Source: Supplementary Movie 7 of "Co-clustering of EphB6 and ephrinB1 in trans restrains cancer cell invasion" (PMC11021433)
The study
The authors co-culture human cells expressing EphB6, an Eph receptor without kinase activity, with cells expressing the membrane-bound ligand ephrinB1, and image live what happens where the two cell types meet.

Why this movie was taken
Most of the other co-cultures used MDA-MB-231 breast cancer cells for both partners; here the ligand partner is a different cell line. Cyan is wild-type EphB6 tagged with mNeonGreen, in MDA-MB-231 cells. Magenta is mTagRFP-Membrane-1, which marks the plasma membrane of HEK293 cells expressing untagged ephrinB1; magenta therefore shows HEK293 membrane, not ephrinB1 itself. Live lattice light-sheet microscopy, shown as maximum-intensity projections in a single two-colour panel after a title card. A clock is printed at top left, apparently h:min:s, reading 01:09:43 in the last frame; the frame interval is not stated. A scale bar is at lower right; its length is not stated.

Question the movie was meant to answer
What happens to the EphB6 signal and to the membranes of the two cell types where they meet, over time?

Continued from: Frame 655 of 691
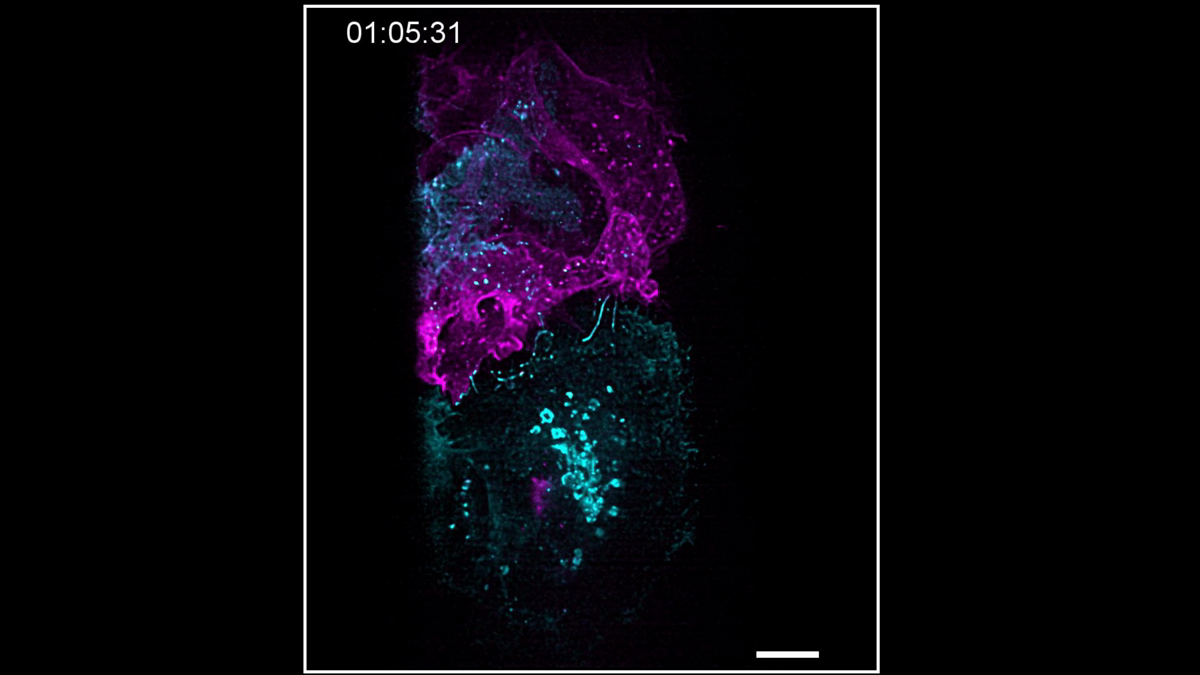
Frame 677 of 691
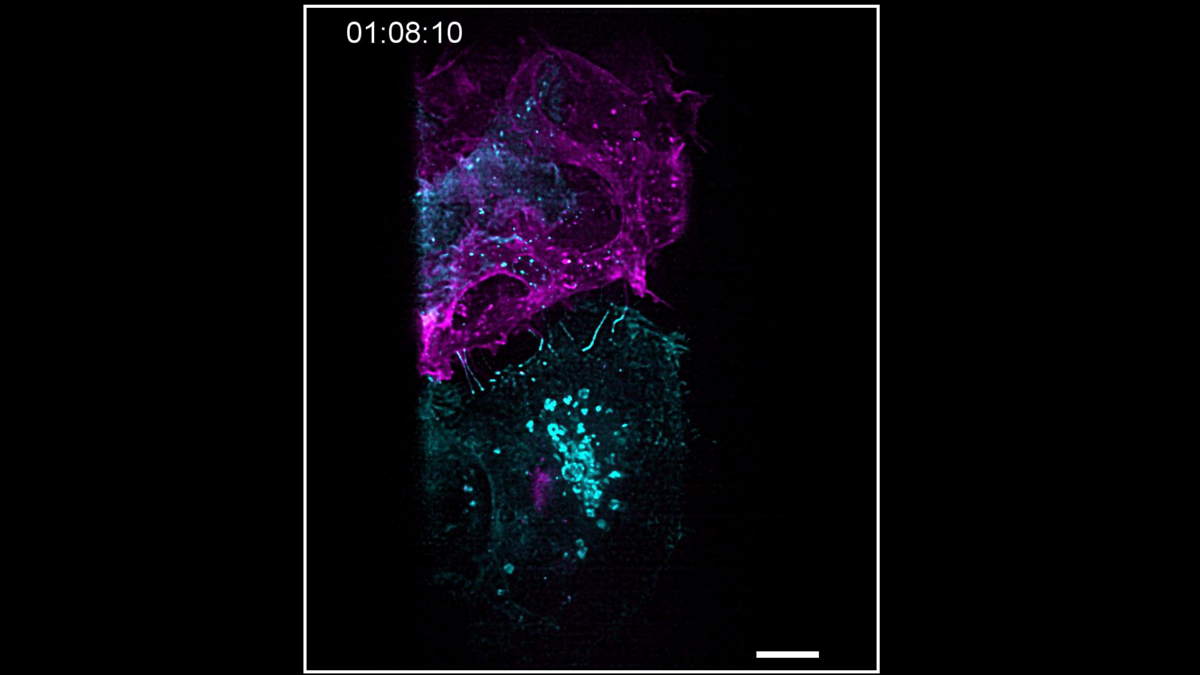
The HEK293 lobe retracts from its remaining contact and draws it out into tethers carrying both labels, the most direct sign in this movie of membrane from both cells in one strand. By 1:06:04 a few parallel threads span the new gap where the lobe had touched the MDA-MB-231 margin. They persist to 1:08:10, with HEK293 membrane and EphB6 overlapping along much of their length and EphB6 brightest toward the MDA-MB-231 end. Probably uncut receptor–ligand complexes hold while the HEK293 cortex contracts, although projection cannot separate a shared tubule from a HEK293 retraction fibre coated with EphB6.

The curved EphB6 piece becomes a line reaching the HEK293 edge, so it was probably slack but still attached, not left behind as I suggested. Dashes nearby dwindle to spots, fitting breakage or uptake.

At the re-engaged site the main rod is maintained, while its neighbour thickens and bends by 1:08:10, suggesting uneven tension. The lobe's looped ruffles flatten into a thin sheet bordered by a smooth arc, and the vesicles stay clustered.

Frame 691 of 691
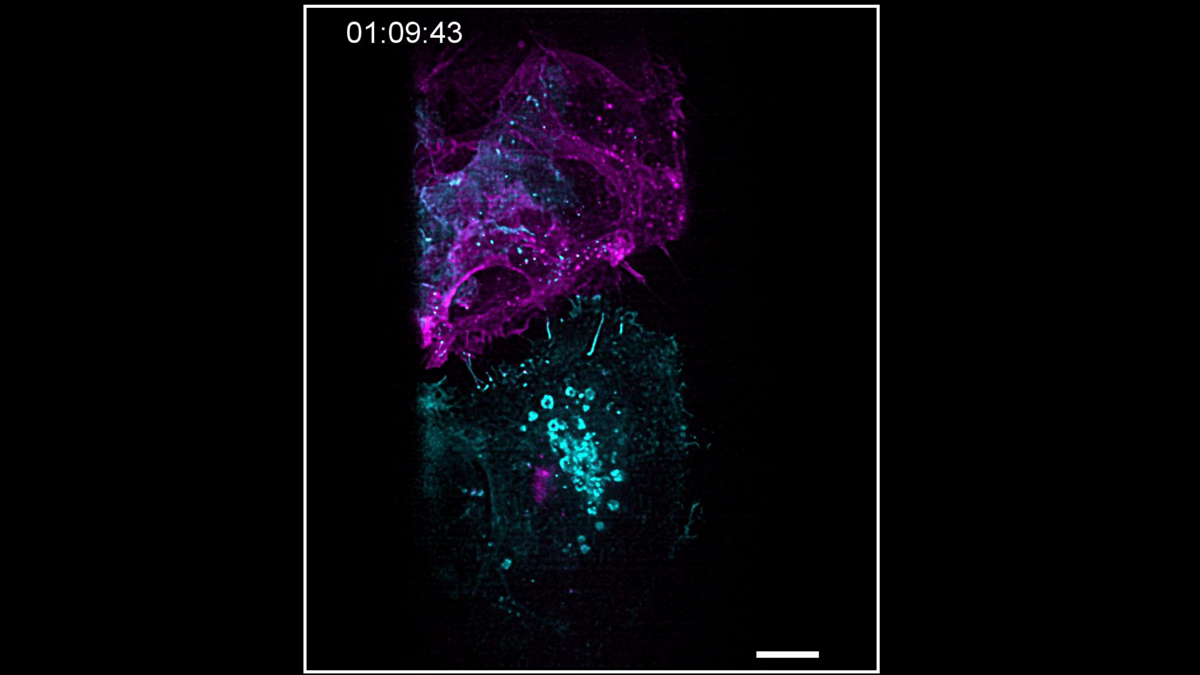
The HEK293 cell withdraws along most of the front as the movie ends, and the EphB6 structures it leaves behind respond differently. Between about 1:09:01 and 1:09:34 its margin pulls away from the re-engaged site and sprouts short spikes, probably retraction fibres or new filopodia. The MDA-MB-231 edge barely moves. There the main rod keeps nearly its full length without clear HEK293 attachment, while its bent neighbour shortens to a stub, as expected if it lost tension or was cut. At the other contact the tethers carrying both labels thin and shorten slightly, with EphB6 spots still at their MDA-MB-231 ends, so attachment there weakens but has not ended.

Overall, EphB6 repeatedly gathers where HEK293 membrane touches, forms tubules, and sheds pieces, several of which travel inward as far as the clustered vesicles. Some EphB6 is also pulled outward with retracting HEK293 membrane. This supports co-clustering that builds tubules, but ephrinB1 itself is unlabelled, and neither shared membrane within tubules nor fusion with the vesicles is proven. Pulling contributes, yet the inner-end growth seen earlier needs another force.

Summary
EphB6 on MDA-MB-231 cells and ephrinB1 on HEK293 cells are both membrane-anchored, so they can bind only where the cells touch. The cells were already in contact when the clock started. HEK293 protrusions repeatedly reached the MDA-MB-231 margin and withdrew, while that margin moved little. EphB6 gathered at these sites into spots and rods. Rods broke repeatedly and released inner pieces: one, free from about 2:05, split into spots, and one of these reached the internal EphB6 vesicles by about 8:10. When the main contact parted (20:03–22:07), one EphB6-bright segment left with the HEK293 edge, and a remaining rod collapsed by about 26:02 and reached the vesicles by about 39:10. Re-engagement from 31:30 brought new rods within minutes; one lengthened inward, was cut at about 46:51, and its free piece compacted and moved inward. Further releases followed at 49:39 and 1:01:05. HEK293 retraction drew several rods into long tethers (55:43–57:40) and again at 1:06:04–1:08:10. At the end (1:09:43) some rods persisted while others had shortened. Uncut receptor–ligand complexes probably held the membranes together.

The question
The movie answers partly. EphB6 clearly concentrates at sites of HEK293 contact and forms rods that lengthen, shorten, bend or fragment (frames 377–471). HEK293 membrane cycles between lobes, ruffles and thin threads, and its withdrawal stretches contacts into tethers (frames 587 and 677). Pieces separate and move into the MDA-MB-231 cell as far as the vesicles (frames 123–163, 495–537 and 615–655), but fusion is not seen. Both labels overlap strongly along tethers (frame 677); in released pieces the HEK293 label is only slightly above that of other EphB6 vesicles, so whether they carry HEK293 membrane is unresolved. Projection cannot show whether membranes are shared, nested or merely adjacent. EphB6:ephrinB1 co-clustering is not shown directly because ephrinB1 is unlabelled; in the paper's Supplementary Movies 5 and 6, where it is labelled, both proteins lie along similar tubules, and in Movie 5 also in vesicles. Without a control here, the need for either protein remains untested.

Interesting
First, one rod's inner end advanced into the MDA-MB-231 area without matching HEK293 withdrawal (40:00–44:06, about 0.3 scale bar). Inward actin flow, motors or an inserted HEK293 filopodium could drive this. I am fairly sure of the growth, not its cause. Actin or microtubule labels, acute inhibitors and unprojected volumes would help.

Second, EphB6 may also be carried the other way. Its bright end slid outward along a HEK293 thread (6:45–7:27), a segment stayed at the HEK293 edge after a tether broke (22:07), and EphB6 spots over the HEK293 cells became much more numerous after about 35 minutes. Uptake by HEK293 cells would fit the two-way transfer known for EphB2 and ephrinB1 (PMC6781437), but another EphB6 cell also overlaps them; confidence is moderate for the tearing and low for uptake. By contrast, a HEK293-label patch beside the EphB6 vesicles is not a late product: it is present at 0:00, fades by about 30 minutes and returns from about 55, so earlier uptake, autofluorescence or overlying material are all possible. Check single planes and MDA-MB-231 cells cultured alone.

Third, the HEK293 side does most of the withdrawing, yet returns. EphrinB1 reverse signalling might bias its protrusions, or HEK293 edges may simply be more mobile. The asymmetry is clear here, its cause is not. Compare ephrinB1 lacking its cytoplasmic tail, EphB6-negative partners, and swapped cell types.

